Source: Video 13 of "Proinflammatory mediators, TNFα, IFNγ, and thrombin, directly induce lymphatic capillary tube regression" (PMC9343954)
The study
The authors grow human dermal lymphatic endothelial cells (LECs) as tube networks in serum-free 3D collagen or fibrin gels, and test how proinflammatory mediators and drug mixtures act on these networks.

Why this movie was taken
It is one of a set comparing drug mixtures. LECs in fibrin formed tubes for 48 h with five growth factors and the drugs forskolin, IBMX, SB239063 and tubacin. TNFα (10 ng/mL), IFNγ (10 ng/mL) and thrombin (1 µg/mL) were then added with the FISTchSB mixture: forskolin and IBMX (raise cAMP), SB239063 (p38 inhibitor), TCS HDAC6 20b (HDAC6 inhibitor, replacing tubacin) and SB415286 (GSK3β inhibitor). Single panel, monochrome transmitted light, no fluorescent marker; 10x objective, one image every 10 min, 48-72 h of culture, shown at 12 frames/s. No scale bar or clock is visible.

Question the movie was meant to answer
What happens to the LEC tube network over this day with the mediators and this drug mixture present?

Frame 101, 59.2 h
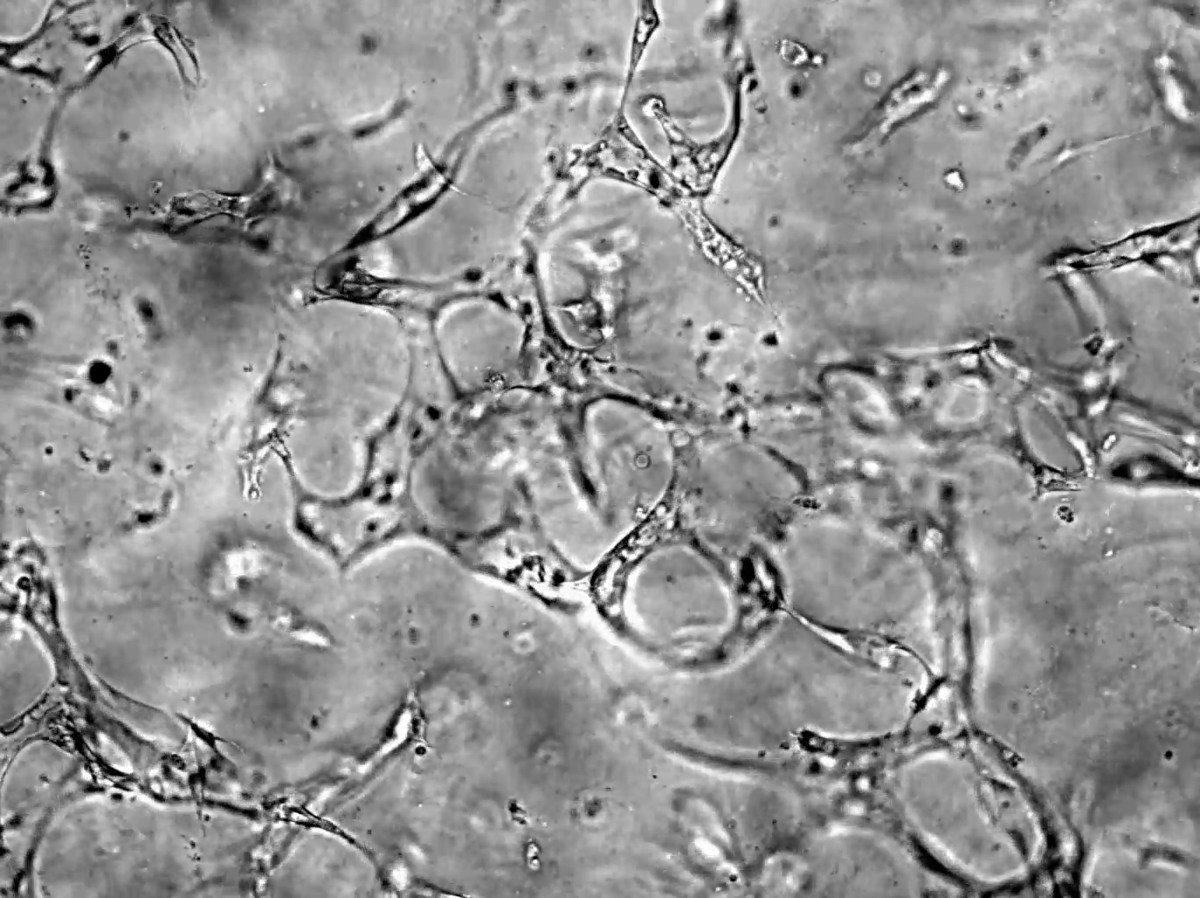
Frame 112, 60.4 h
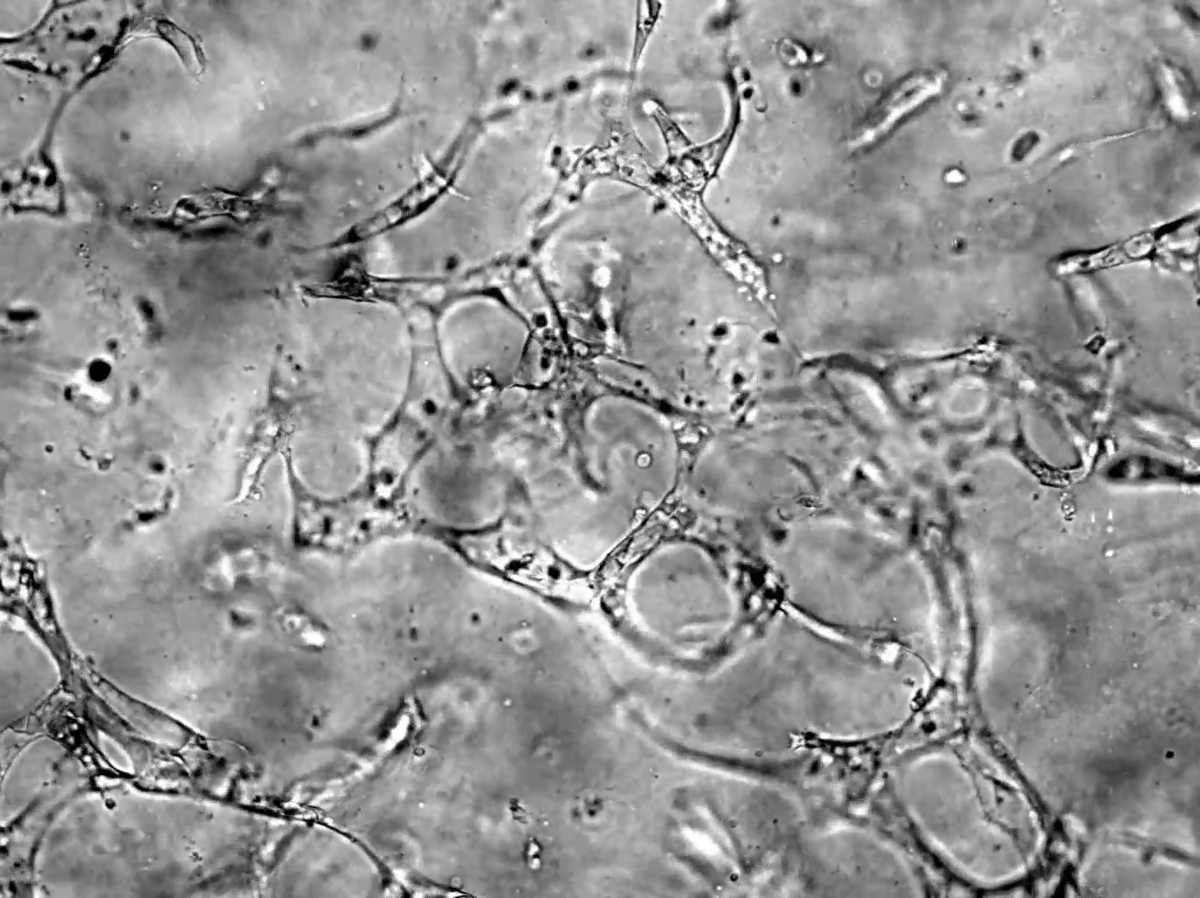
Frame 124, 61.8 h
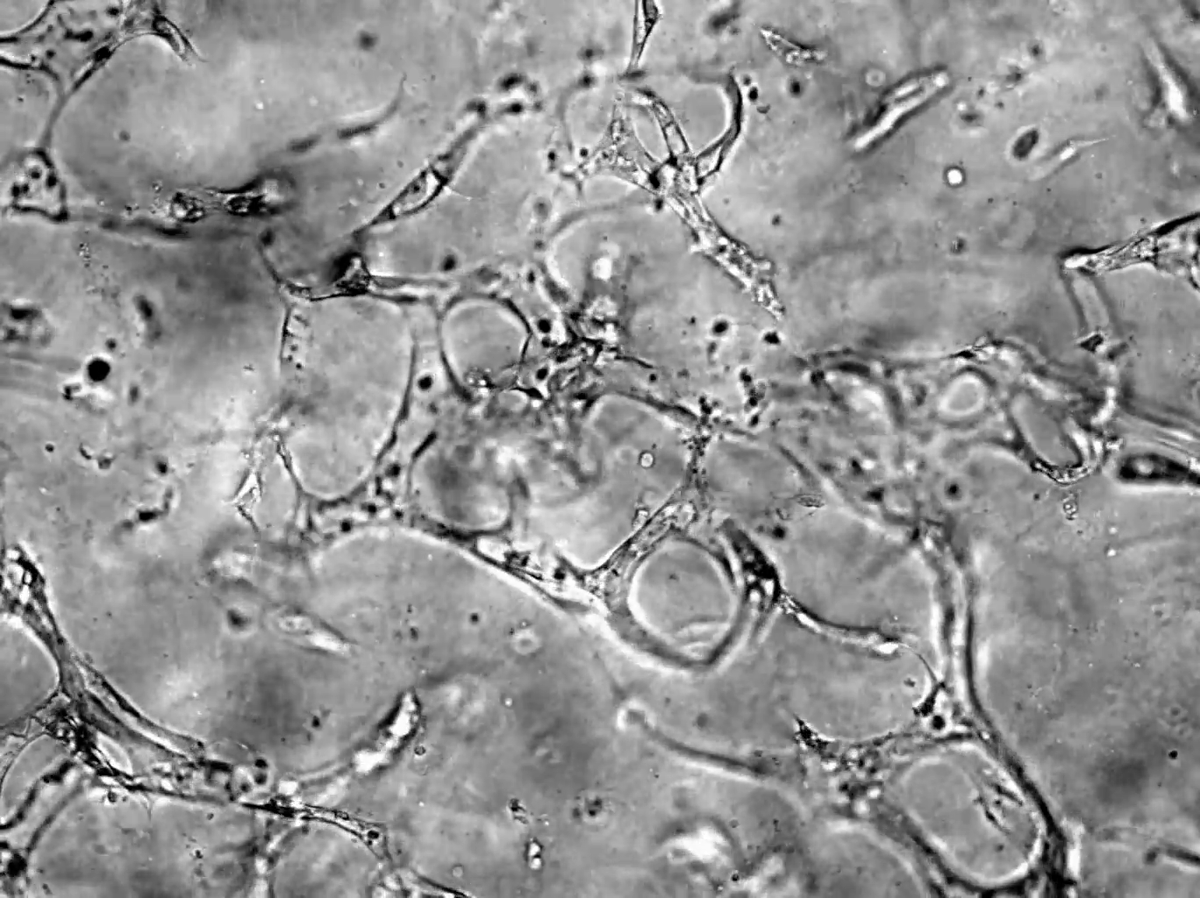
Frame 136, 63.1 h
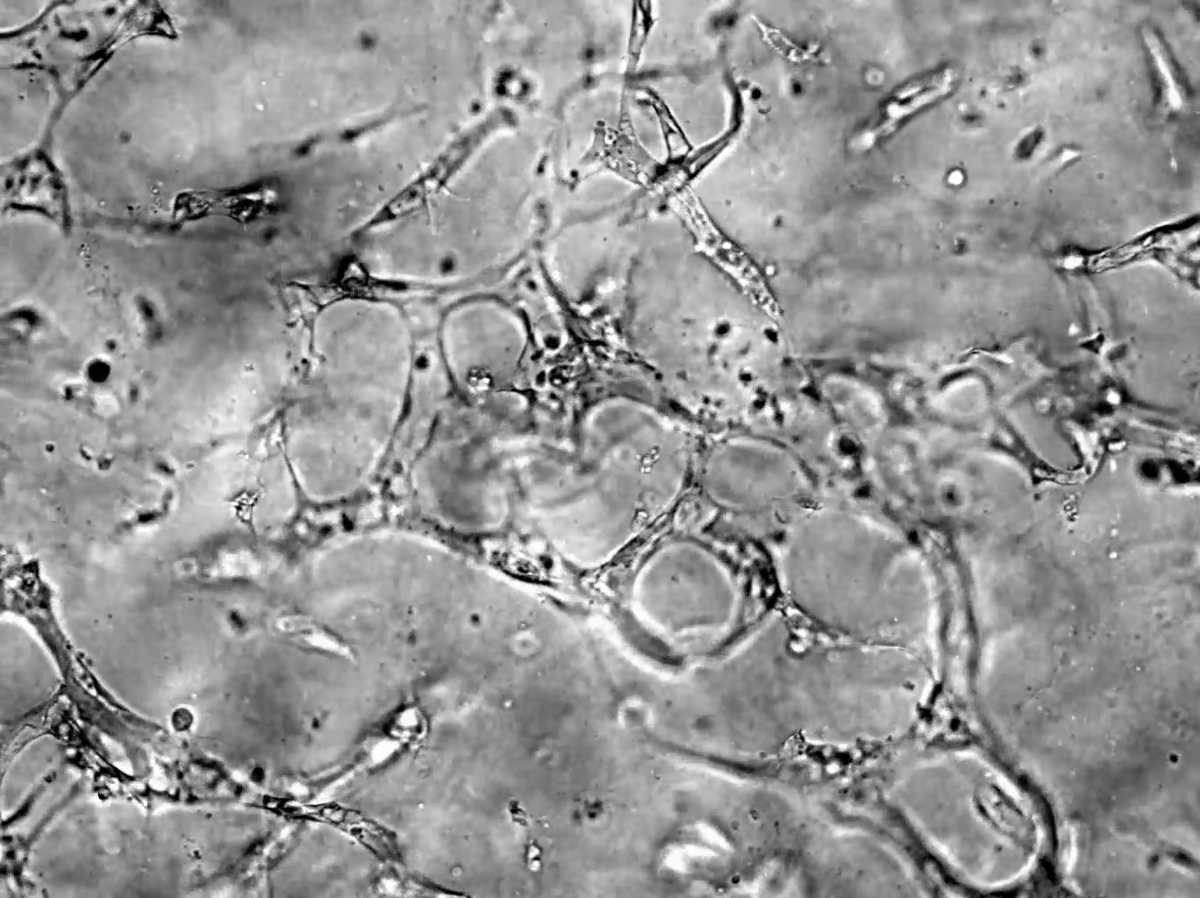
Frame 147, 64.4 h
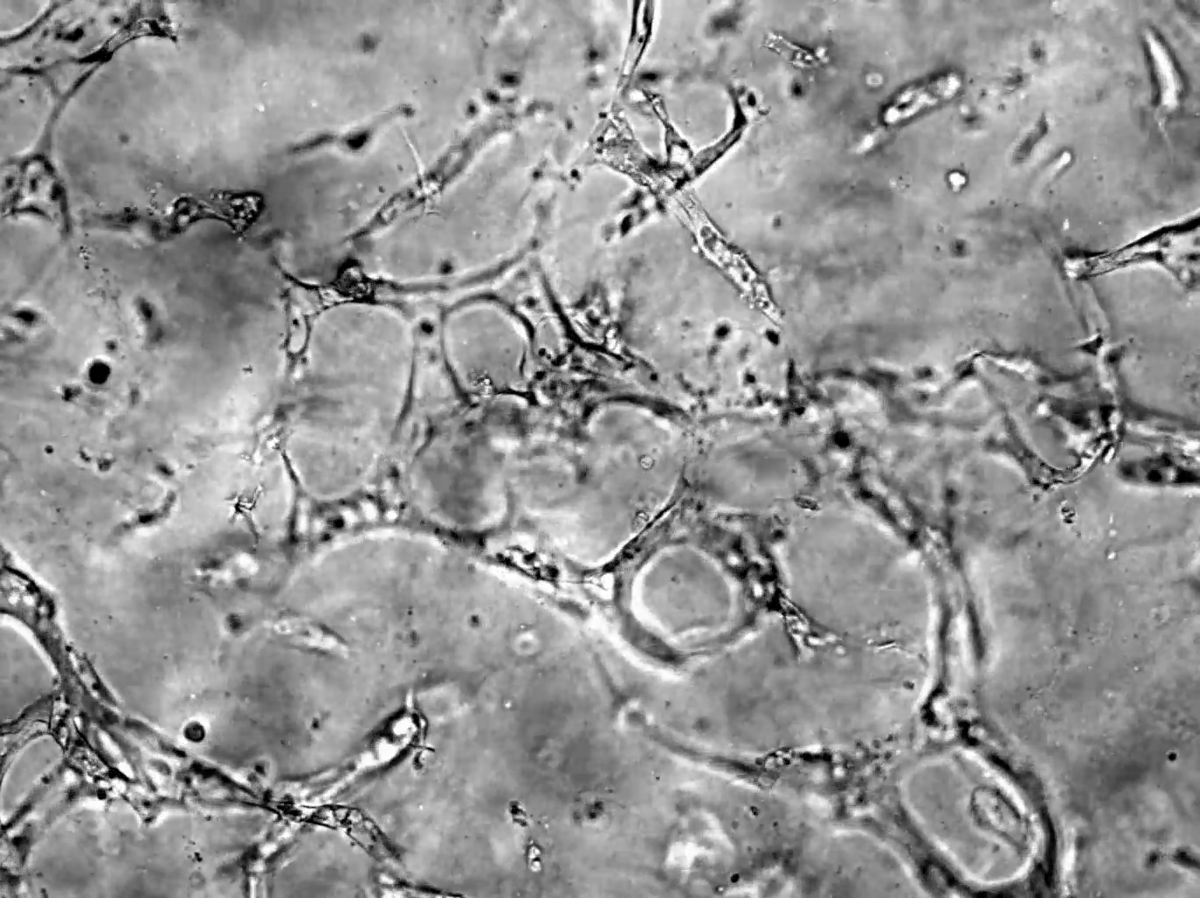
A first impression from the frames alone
A compact dark body travels up the partition between two ovals, then reverses and moves back down. A single round dark body sits low in this partition at about 58-59 h. It climbs to near the top by about 64.4-65 h, stays briefly, then descends again through 66.8-71.7 h. The excursion is roughly one small-oval diameter, while both oval outlines stay nearly in place. The notes do not mention it. Slow, reversible movement confined to one partition suggests a real channel or a cell body inside it. It could be a nucleus or soma shuttling along a cell, a whole cell migrating back and forth, or a corpse carried in a narrow lumen. The turning point falls in the period when the neighbouring upper-left wall and hub attachments were failing (64.7-66.1 h), so the reversal might follow a change in tension. Identity across sampled frames is inferred from position and appearance.

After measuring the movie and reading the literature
Small round body drifts within a lymphatic strand
In a cultured lymphatic vessel network, one small round body drifted up a strand between two gaps and then part of the way back; it is probably a dead cell or cell fragment, and what moved it is unknown.

Two limits first. Nothing in transmitted light can show whether this body lies in a lumen or in a cell, or whether it is dead. And my test of a cause failed: hour-to-hour wall movement at the node does not follow the body better than time-shifted controls.

What is seen is simple. Lymphatic endothelial cells form a plexus of pale strands around smooth gaps. In one strand one compact body travels up and partly back. Followed by a guided track through every distinct image, it rises from row 413 at frame 101 to row 325 at 64.4-64.6 h, lingers until about 66.3 h, and descends to row 387 by 70.5 h before creeping up again. Fixed debris moves only a few pixels, and the field does not shift at the largest jumps. So the observation stands, for one body and one large excursion.

It is less singular than described. A body is there from the start, as a ringed granular sphere that blackens with a focus change, and it may make an earlier excursion, across one uncertain step. Round dark bodies are visible in tubes of the four other fibrin movies. Back-and-forth motion held up on re-inspection in one of those four: two bodies in Video 10, about 26 pixels each. That culture received no inflammatory mediators, so small reversals do not need them. Candidates in Videos 11 and 15 failed and Video 12 is uncertain. I cannot say whether treatment changes how often this occurs.

I read the body as a dead or rounded cell, or a fragment, in an open tube (about 55%, inferred). The strand is wider than the body and such tubes have lumens. The main rival is a remnant carried in or on a living cell (about 32%). A neighbour in the same strand moved the opposite way during the descent, but the same way before and after, so one plug flow does not explain it.

The proposed tension trigger is not supported: the apex falls at or before the reported wall failures, which I did not re-measure, and fast descent comes after them.

The source text passages, Figures 1, 3 and 6 and the supplement do not report moving remnants. The nearest known result is shedding of apoptotic endothelial cells into lumens, called commonly observed (PMC8038986). What remains new is one measured path of an ordinary object.

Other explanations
The first four options, with the best reading, are exclusive and sum to 100%.
1. Remnant or vacuole inside or stuck to a living endothelial cell and carried by it: about 32%. For: pauses and jumps, opposite motion of the neighbour. Against: no cell outline is seen travelling with it.
2. Nucleus or living soma shuttling: about 7%. Against: compact, granular and sharply ringed when in focus.
3. Several bodies exchanging identity: about 4% for f101-212. Against: continuous at full rate.
4. Drift or focus: about 2%. Against: debris and global shift are far too small.
Separate question of cause: wall-tension release as trigger of the reversal, about 8%. The apex (64.4-64.6 h) is at or before the first reader's 64.7-66.1 h failure window, the body barely moves within it, and fast descent begins near 66.3 h. I took the failure times from the first reader and did not re-measure them. One event cannot separate timing from chance. Squeezing by wall movement in general: not supported.

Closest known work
Nearest: PMC8038986 (opened at passages), a review calling shedding of apoptotic endothelial cells into the lumen commonly observed. Same: dead cells in lumens. Different: in vivo, cleared by macrophages, no track of a remnant.
PMC3877341 (opened at passages): fibrin tube assay from the same system; tubes lie in vascular guidance tunnels and pericytes move along their outer surface. Different: labelled pericytes, no remnants tracked.
PMC11564304 (abstract opening only): oscillatory forces in zebrafish vessels; no luminal body.
PMC9343954 (source, opened at passages): not mentioned there.
Left as new: only the measured back-and-forth path of one unlabelled body in an unperfused lymphatic culture.

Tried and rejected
Free-running peak tracking locked onto the wall before f142 and near f198. Three of four debris references locked poorly (correlation 0.46-0.65). The automatic reversal count missed the known excursion as one track and is not used to compare treatments. On re-inspection the Video 11 and 15 candidates failed and the Video 12 return became uncertain, so my earlier claim of repetition in Videos 10 and 12 is withdrawn to Video 10. A second candidate in this movie, at (555,577), is too close to the wall to count. My earlier idea that tube narrowing pushed the body is withdrawn as the stated cause. Widths at rows 335 and 355 switch between wall and body.

